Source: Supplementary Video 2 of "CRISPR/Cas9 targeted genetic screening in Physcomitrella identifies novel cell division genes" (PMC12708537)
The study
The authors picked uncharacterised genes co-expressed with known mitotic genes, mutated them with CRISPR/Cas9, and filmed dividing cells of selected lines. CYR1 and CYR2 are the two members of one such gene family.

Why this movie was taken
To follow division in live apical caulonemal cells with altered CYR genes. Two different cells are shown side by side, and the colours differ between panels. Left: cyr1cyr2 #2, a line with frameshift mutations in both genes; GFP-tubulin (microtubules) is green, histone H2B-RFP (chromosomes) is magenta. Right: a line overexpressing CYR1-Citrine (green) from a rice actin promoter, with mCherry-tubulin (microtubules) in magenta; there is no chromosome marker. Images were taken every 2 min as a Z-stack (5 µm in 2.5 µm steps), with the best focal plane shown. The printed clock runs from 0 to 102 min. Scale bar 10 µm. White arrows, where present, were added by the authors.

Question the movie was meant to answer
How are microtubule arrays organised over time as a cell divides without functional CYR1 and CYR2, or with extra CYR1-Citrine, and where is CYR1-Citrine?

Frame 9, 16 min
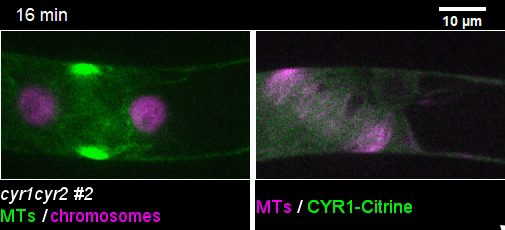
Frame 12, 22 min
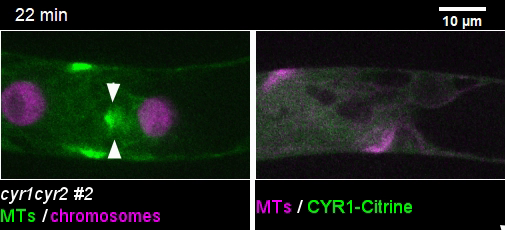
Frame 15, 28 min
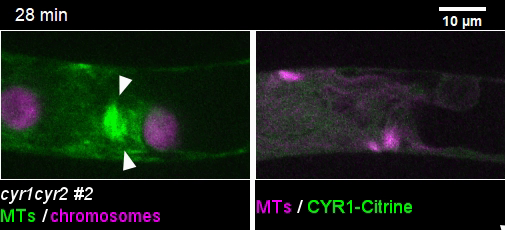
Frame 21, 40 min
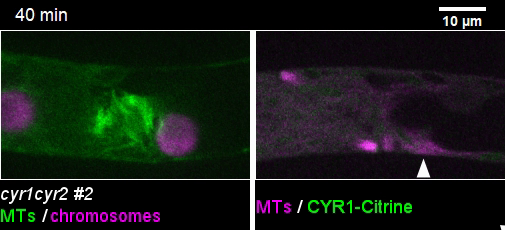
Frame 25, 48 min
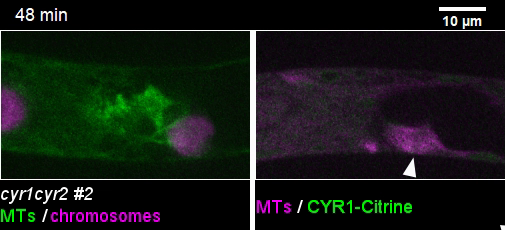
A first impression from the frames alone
A second, phragmoplast-like microtubule array assembles beside one uncondensed nucleus after the first phragmoplast has cleared. Seen: a small tubulin focus at 20-22 min widens to a band by 28 min and becomes two opposed masses with a thinner gap at 32-34 min (author arrows). It then turns into an arch at 42 min and ragged patches by 48 min. The H2B nucleus stays round and uncondensed throughout. Established: a phragmoplast normally forms from the anaphase spindle midzone between two separated chromatin masses. Inference: the cell may keep its phragmoplast-building capacity after the first array is finished, so loss of CYR may uncouple assembly from the spindle midzone or delay its shut-off. The movie has no wild-type cell, so it cannot show that CYR loss is the cause.

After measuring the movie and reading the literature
Second phragmoplast-like array forms in moss cyr mutant
In one of one filmed moss cells of this mutant in this movie, a second phragmoplast-like bundle of microtubules grows beside one daughter nucleus while the first is still fading, and the authors already marked and counted such events.

The tests that would prove a phragmoplast (EB1 polarity, MAP65, membrane label, full stack) and those that would prove cause (matched wild-type and rescue counts) cannot be run on these movies. What follows is shape and timing in one cyr1cyr2 cell, chosen by the authors.

In that cell the first phragmoplast expands and leaves a cleared core with two cortical spots by 14-16 min. At 20 min tubulin specks appear in clear cytoplasm near the vacuole-side nucleus. By 22 min they form a focus of about 16 µm², roughly 6 µm off the division plane. It widens to a band, peaks at about 85 µm² at 36 min, bends into an arch, frays by 48 and falls below threshold by 56. Both nuclei stay round and uncondensed.

Two corrections follow. First, the array does not wait for complete clearing: the ring keeps more than half of its 18 min signal at 22 min and vanishes only by 32. Second, the two-sided form is firm only at 36-38 min (dip 0.50 and 0.37). At 34 min it depends on the axis chosen, and at 32 it is no deeper than before.

A second assembly site within the same cytokinesis window is the best reading, at about 65% for a true phragmoplast. Brightness and a two-mass stage favour it. Its gap is much deeper than that of the first phragmoplast (0.04-0.09), and it is one-sided for 10 min, so an exaggerated endoplasmic array remains a real rival. Released ring tubulin cannot account for all of it: the array gained 110 units while the ring lost 55.

The right-hand CYR1-Citrine cell also makes extra arrays, a block beside the lower spot and a mass at 40-54 min, without a clear two-sided gap. None forms in 4 of 4 testable cells of Videos 3 and 5, though some records are short and the marker differs. Video 1 gives a remnant in #1 and nothing scorable in #2; Video 4 ends too early.

The source paper already reports this as secondary phragmoplast formation, with abnormal or multiple phragmoplasts in 4 of 12 cells of this line, 2 of 11 of the other, and multiple ones in 2 of 7 CYR1-Citrine and 0 of 7 CYR2-Citrine cells. Figures 2 and 3 do not show it; Supplementary Figure 1 images could not be opened. The nearest other opened paper, on moss SABRE, describes a persistent first array. What is left as new is overlap timing and off-plane position in one cell, a detail.

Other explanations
1. Exaggerated post-mitotic endoplasmic/perinuclear array (about 22%). For: next to one nucleus, one-sided early, deep gap, arch, later interphase-like strands. Against: as bright as the first phragmoplast; 0 of 4 testable cells in Videos 3 and 5 form a bright mass, though they were followed only 8-28 min past core clearance and carry a different tubulin marker (mCherry), so sensitivity may differ.
2. Displaced fragment of the first phragmoplast (about 10% left cell; likely for the right cell's early block and Video 1 #1). For: the lower spot smears toward the nucleus at 22-28 min; the right block sits directly beside the lower spot. Against: the left array starts about 30 px from either spot.
3. Focus change in a best-plane movie (about 3%). For: 3D shape unknown. Against: smooth growth over 8 frames with total green 1.29, 1.42 then 1.20 million.
4. Second spindle (under 1%): H2B uncondensed.
5. As cause: ploidy or adaptation instead of CYR loss; not excluded.

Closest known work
Nearest: PMC12708537 (opened, source): same event, same cell, same name. Left as new: overlap timing and off-plane position in one cell.
PMC7987345 (opened, passages; moss SABRE null): late phragmoplast microtubules (10 of 10 at least 50 min, control 28-50 min) and cytokinesis failure. Same: moss protonema. Differs: the first array persists; no second array in the passages read.
PMC4171706 (opened, passages; moss myosin VIII): guidance and plate position; no second array in the passages read.
PMC12619088 (opened, passages; moss sphingolipid mutants): incomplete walls; no second array in the passages read.
PMC11074315 (not opened, abstract; Arabidopsis alpha-Aurora): disk persists late; one array.
PMC7866812 (not opened, abstract; katanin): aberrant phragmoplast and delayed expansion.
Established knowledge, no paper opened: phragmoplasts can form between non-sister nuclei in endosperm.

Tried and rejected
Saturation and repeated frames: none. Focus or bleaching: total signal nearly steady. Ring-spot drift: spots fade in place. Second mitosis: no condensation. Axis robustness: 36-38 min survives, 34 is borderline, 32 fails. Full tubulin recycling from the ring: rejected by the 55 against 110 mismatch. Repeat in Video 1: not confirmed. Area scan: finds the right cell's extra arrays (positive control) but none in Videos 3 or 5. Nine searches found no independent moss report of a second phragmoplast; title/abstract search of open papers only.

